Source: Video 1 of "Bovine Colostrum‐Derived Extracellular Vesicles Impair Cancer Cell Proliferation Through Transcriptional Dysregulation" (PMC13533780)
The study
The authors isolate extracellular vesicles from bovine colostrum (Col-EVs; small membrane-bound particles, mostly around 100-200 nm) by filtration and ultracentrifugation, add them to human gastrointestinal cancer cells and other cells in culture, and test what they do to the cells.

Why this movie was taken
It is part of the first description of how cultures behave over time with Col-EVs. Four panels: top row LoVo (colorectal cancer), bottom row PANC1 (pancreatic cancer); left column control, right column Col-EV treated. Cells were seeded the day before imaging. Brightfield, 5x objective, 37°C and 5% CO2; no fluorescent markers. Images were acquired every 30 min over 69 h; this file has 23 frames with a printed clock from 0 h to 66 h, so about 3 h per frame. Scale bar probably 100 µm (given for the matching figure, not for the movie). The exact control used for this movie is not stated.

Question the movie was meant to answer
Over about three days, how do the area covered by cells and the cells' appearance and arrangement compare between control and Col-EV-treated cultures, in each line?

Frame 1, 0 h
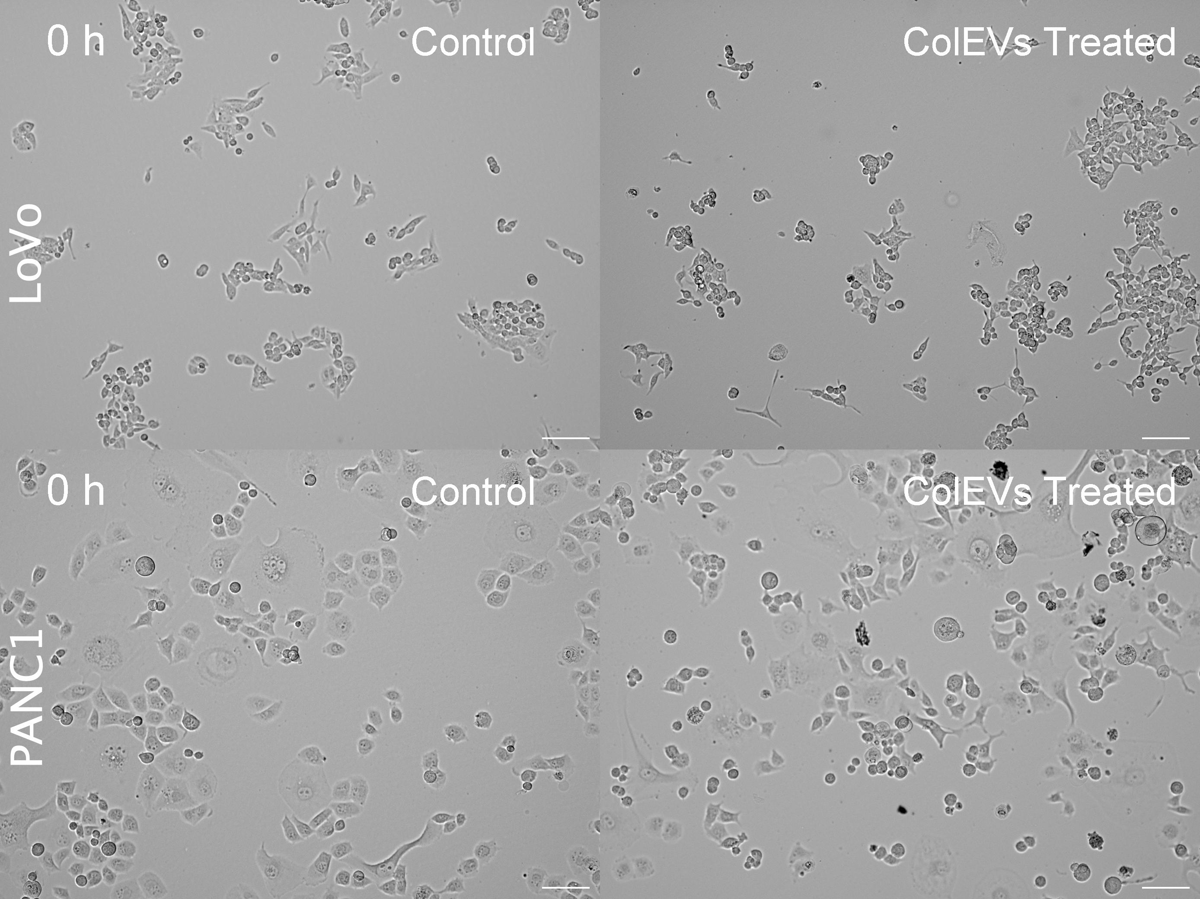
Two human cancer lines, each a day after seeding, are attaching to the dish and beginning to colonise it. The LoVo colorectal cells sit in separate islands of small, tightly packed cells, with a few spindly cells reaching out long processes, and most of the substrate is bare. The PANC1 pancreatic cells are more mixed: small polygonal or rounded cells lie among very large, thinly spread ones with big nuclei and prominent nucleoli, probably polyploid giant cells, which tumour-derived lines can contain (PMC5923373).

Normally, such cells spread by actin-driven protrusion, crawl, round up to divide and spread again, so covered area rises through both proliferation and spreading. Adhesion between cells and to the substrate sets whether they form sheets or clumps. The experiment asks whether colostrum vesicles, which cells may bind or engulf, shift that balance. Single vesicles are too small to resolve here, so mainly the cells' response can be read.

The starting points are unequal. LoVo covers a similar fifth to quarter of the field in both panels, but the largest treated island is more than twice the size of the largest control one. Treated PANC1 has more rounded cells, one swollen sphere about 65 µm across, and dark, granular clumps, probably dead cells or debris. Rounding could mean mitosis, incomplete attachment, dying or an early vesicle effect; one frame cannot say. Each culture is therefore best judged against its own start.

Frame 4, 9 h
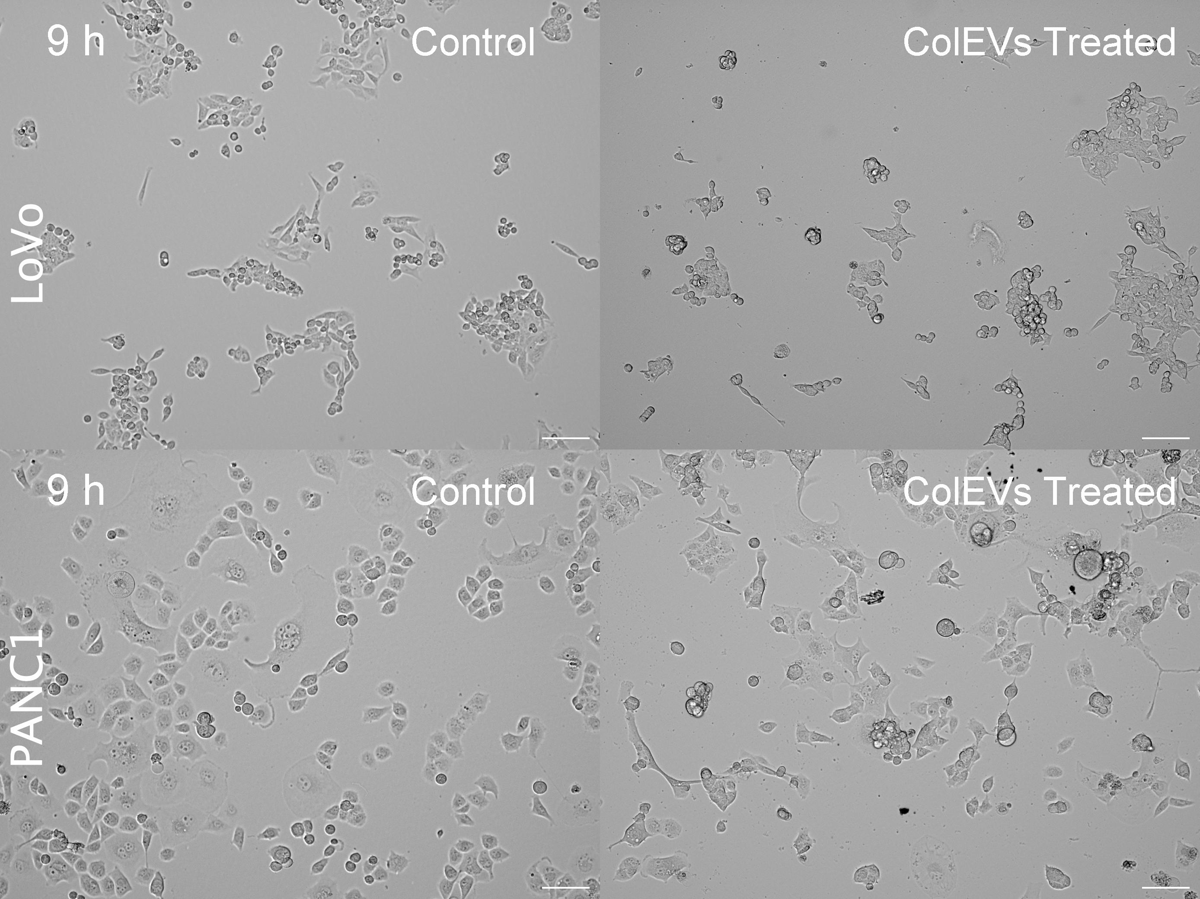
The treated cultures are reorganising by contact and shape change, while the controls mostly spread and crawl. In treated LoVo, two of the large islands flatten into sheets with cell borders harder to see, unmistakably by 6 h (part of the change at 3 h is a shift in focus). The third large island does the opposite: by 6–9 h its rounded cells are heaping into a mound. Several small groups contract into compact knots, so cover slips from about a quarter of the field to about a fifth. Control LoVo cells stay individually distinct in loosely extending islands, and their cover edges up.

Treated PANC1 cells gather into multicellular clumps, while others flatten or stretch into long, thin processes. Many of the initially isolated round cells are gone, so rounding at the start was partly a passing state. Control PANC1 cells migrate in loose, flat groups and fill space more evenly.

Change this fast points to altered adhesion and actomyosin tension rather than slower growth, probably with cell–cell contacts winning over substrate grip; vesicle coating of cells or dish could do this. Some treated PANC1 cells look swollen or hold large clear compartments, which could be vacuoles, blebs or engulfed neighbours. The largest such sphere moves about the dish with a small clump attached. Death cannot be judged without a marker.

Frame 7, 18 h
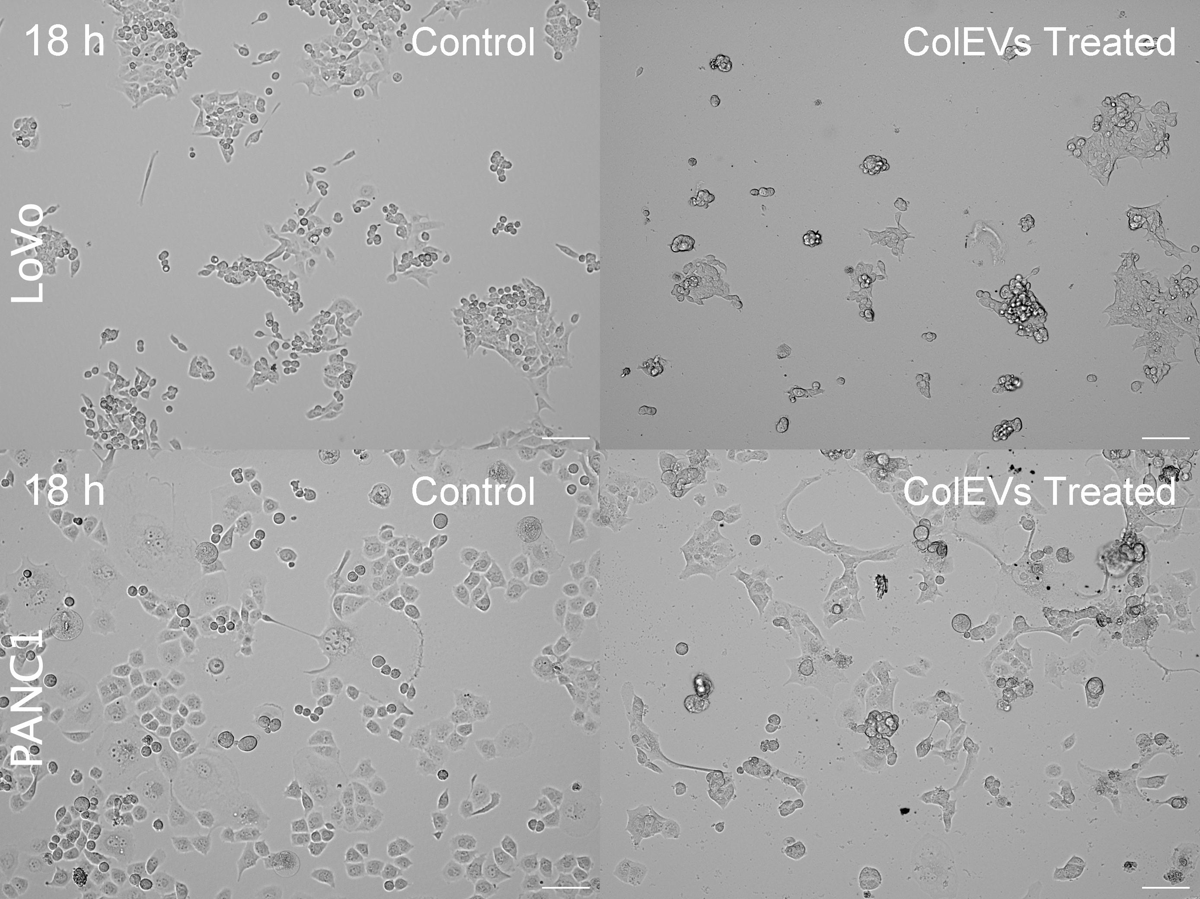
The controls are now building up cell numbers, while the treated cultures keep pulling inward. Control LoVo islands become fuller and send flattened cells out at their margins. Control PANC1 fills in as cobblestone groups, with many rounded pairs among them that are probably recent or ongoing divisions.

In treated LoVo, the heaping island draws in its outlying cells and becomes a dense, dark mound. Spindly outliers shorten and round up, and a loose chain of cells shrinks step by step into two compact knots. Even the largest sheet draws in parts of its edge, so covered area stalls or falls. This supports contraction and weak substrate grip, though low proliferation may now add to it.

Treated PANC1 responds differently. Some clumps persist, and the one carrying the swollen sphere sits out of focus above the dish from 12 h. Its sphere loses its smooth, sharp outline by 18 h, so this looks more like a ballooned cell breaking down on a raised clump than orderly stacking. Other cells stretch into long, arched strands linking groups. Those cells still hold the dish firmly enough to bear tension, so adhesion is redistributed there rather than simply lost.

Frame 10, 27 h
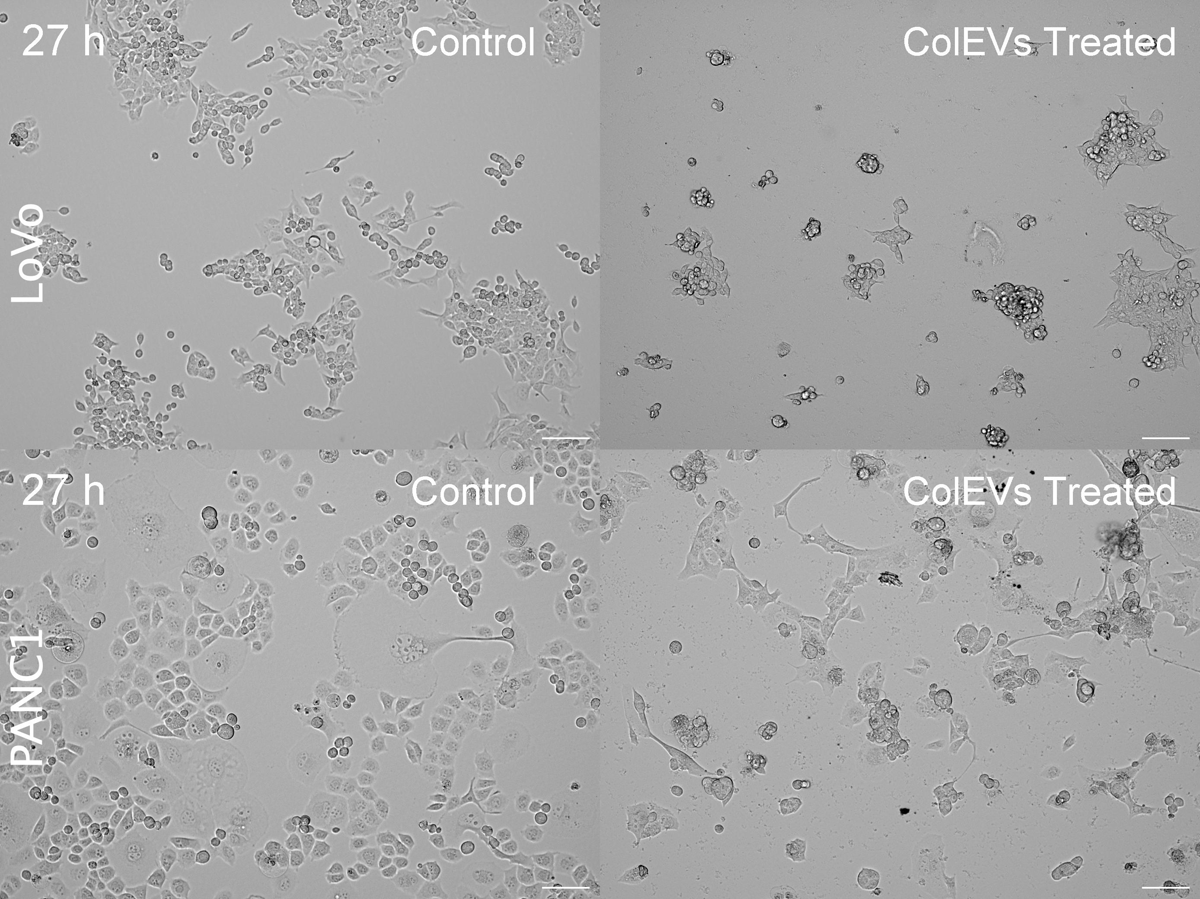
The controls turn growth into coverage, while treated cells heap up or stay bare-edged. Control LoVo islands widen and begin to join through flattened, spindly cells at their margins, and control PANC1 patches merge into a denser cobblestone.

In treated LoVo, rounded cells pile up on two formerly flat sheets, and an elongated group draws into a mound; daughters that fail to respread, or cells retracting, could both build these heaps. A tiny chain bends into three round cells with a dark granular body beside them, which fits one cell dying as well as one division. Compaction is not universal: the largest sheet stays flat with pointed edges, and one knot loosens and partly flattens.

The bare substrate in both treated cultures is now acquiring a fine, speckled deposit that the control gaps lack. It is probably aggregated vesicles, colostrum protein or cell debris; casein micelles tend to co-purify with colostrum vesicles (PMC13131384). Such a coat could alter grip, although the cells began to compact before it was obvious.

Treated PANC1 strands shorten, and the arched one becomes an angular, thinner link, as expected under actomyosin tension. One raised pair settles into a clump by 21 h, while the out-of-focus mass turns darker and more granular, probably dying. Long processes also occur in a control giant cell, so they are not treatment-specific.

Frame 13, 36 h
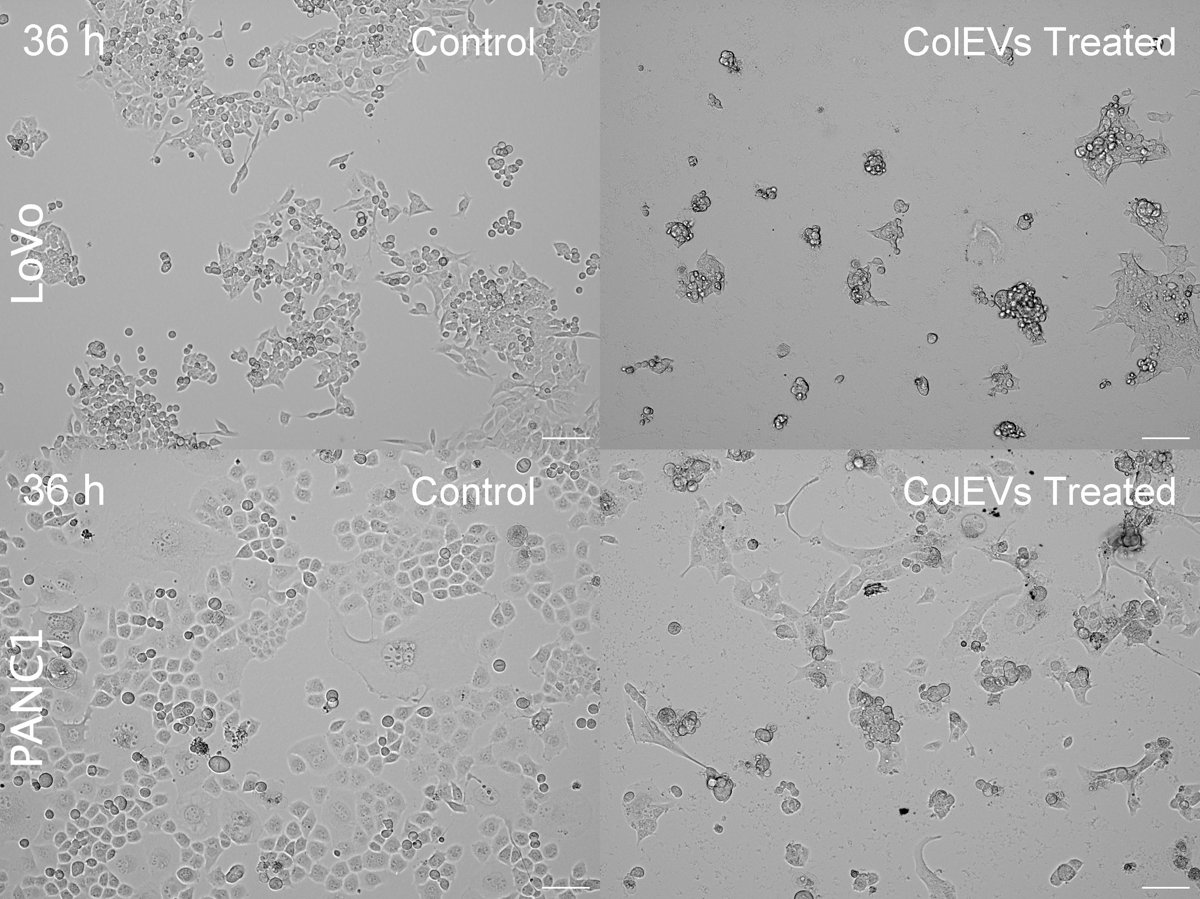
The controls are closing their gaps, while treated cells still redistribute between spread and gathered states with little net gain in cover. Control LoVo islands fuse into broader bands. Control PANC1 cobblestone thickens, and a bright line across some of its rounded cells, including one very large cell at 36 h, is probably a metaphase plate. The control giant cell withdraws its long process, becomes briefly bipolar, then flattens broadly by 33 h, so such extensions can be transient migratory shapes.

In treated LoVo, a small spindly group rounds into a knot, whereas the large sheet and the upper mound keep flat, pointed margins. Substrate grip is therefore uneven, not absent. The speckled deposit on the bare substrate gets denser.

Treated PANC1 cells draw in a long tether and nearby flat cells, leaving a clump tied by thick strands to the dark mass. Elsewhere, a rounded cell puts out a flat foot while round cells stay perched on it, so rounding there was not terminal. The angular link of the arch persists, and the flattened cell beside it keeps a smooth, inwardly curved edge, a shape typical of a contractile cell held between a few anchors.

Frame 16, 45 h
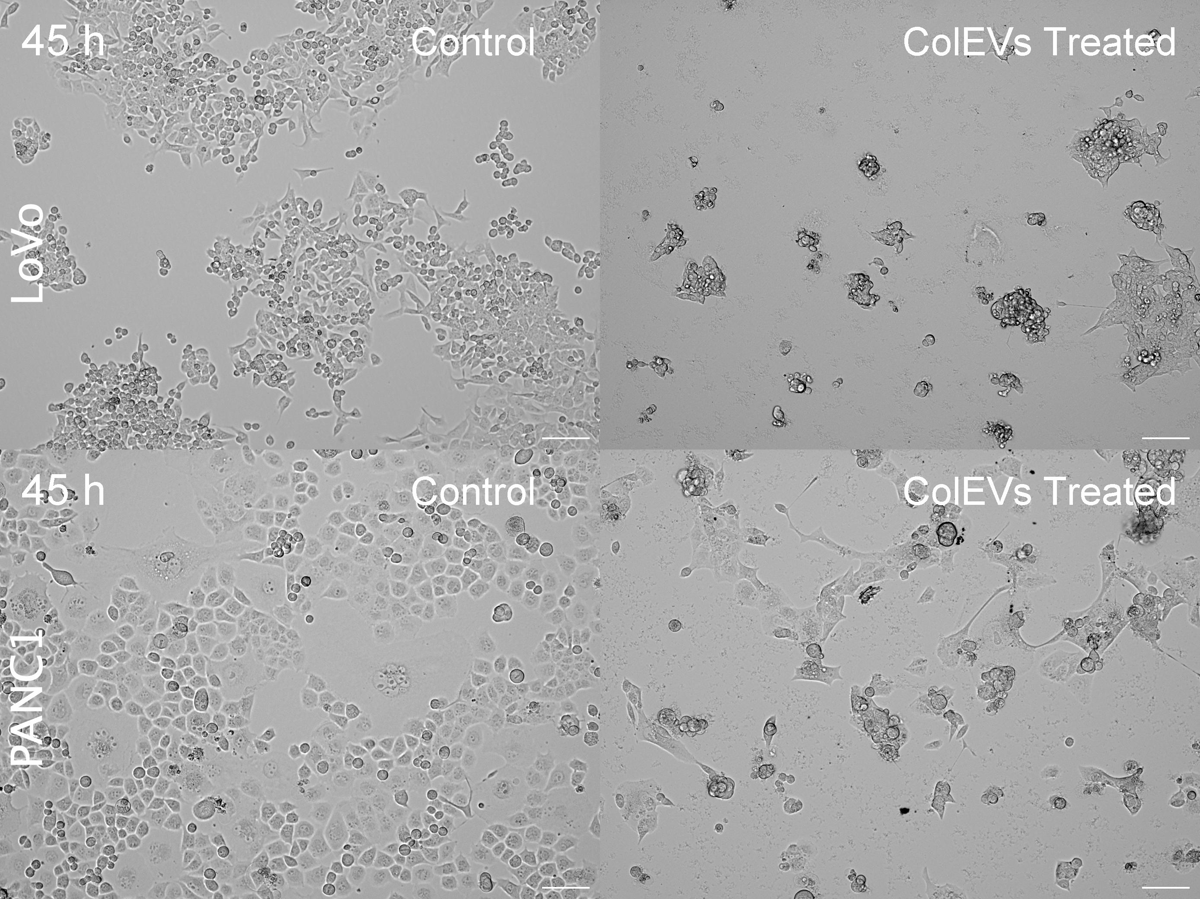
The controls keep converting division into coverage, while treated cells lose or shift weak attachments. Control LoVo islands merge further, and two small detached control groups enlarge by about 30–60% but stay rounded, so small groups need not spread even untreated. Control PANC1 cobblestone thickens, with a giant cell thinly covering part of an apparent gap.

In treated LoVo, one whole knot shifts about 120 µm, and a small cluster turns ragged before leaving its place, probably through poor anchorage and possibly death. Elsewhere a flattened island tightens and the upper mound heaps, yet one knot stretches out. The largest sheet stays flat, and a single small cell leaves its margin and crawls toward the middle mound, covering about 65 µm between 42 and 45 h and trailing a long, thin thread. Some treated cells therefore still grip and migrate.

Treated PANC1's arch straightens and its outer process separates, leaving a thread behind: tension probably overcame a weak link. Near it, a swollen pale cell shifts position and becomes dark-rimmed, which could be rounding, detachment or dying. Newly taut strands still link other clumps, so firm anchors persist.

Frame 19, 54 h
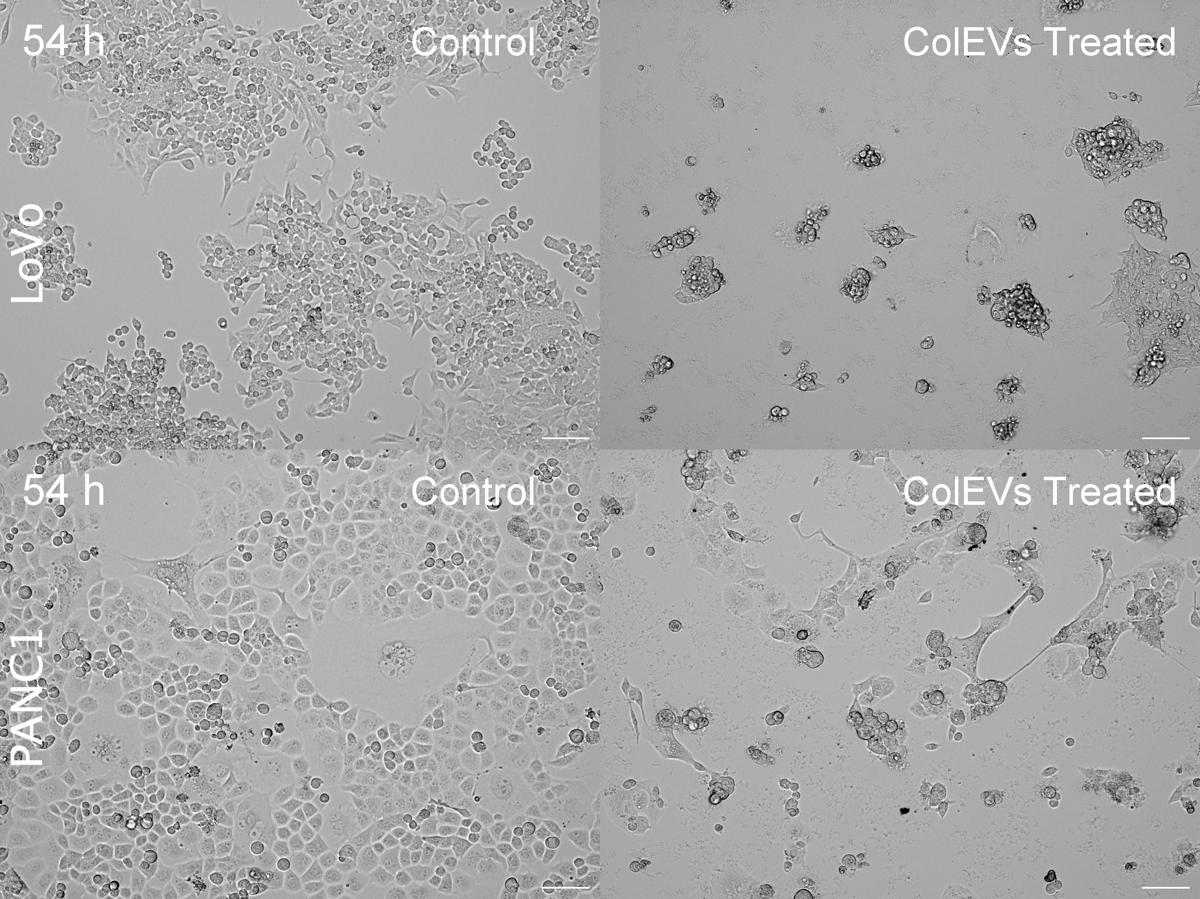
The controls are still gaining ground, while the treated cells rebuild the same few contacts under tension with little new coverage. Flattened cells at the margins of control LoVo almost bridge the gap between islands. Control PANC1 packs more tightly, although one giant cell, thin and broad through 51 h, contracts into a compact, angular shape by 54 h, so abrupt retraction also occurs untreated.

In treated LoVo, an elongated group becomes a short row of rounded cells, and part of the largest sheet heaps up. The cell that left this sheet appears to reach the middle mound by 48 h; its trailing thread then hangs from the mound, shortens and is gone by 54 h, as a retraction fibre would. One small knot instead puts out pointed feet, so grip remains reversible.

In treated PANC1, a cell spreads along a curved edge by 51 h, then narrows to a taut strand at 54 h, and a neighbouring arch pulls straight: probably actomyosin cycling between weak and firm anchors. The swollen, dark-rimmed cell darkens inside and raises a clear, round blister at 54 h, which favours membrane injury or dying over respreading. Another stretched cell turns ragged and granular, possibly dying.

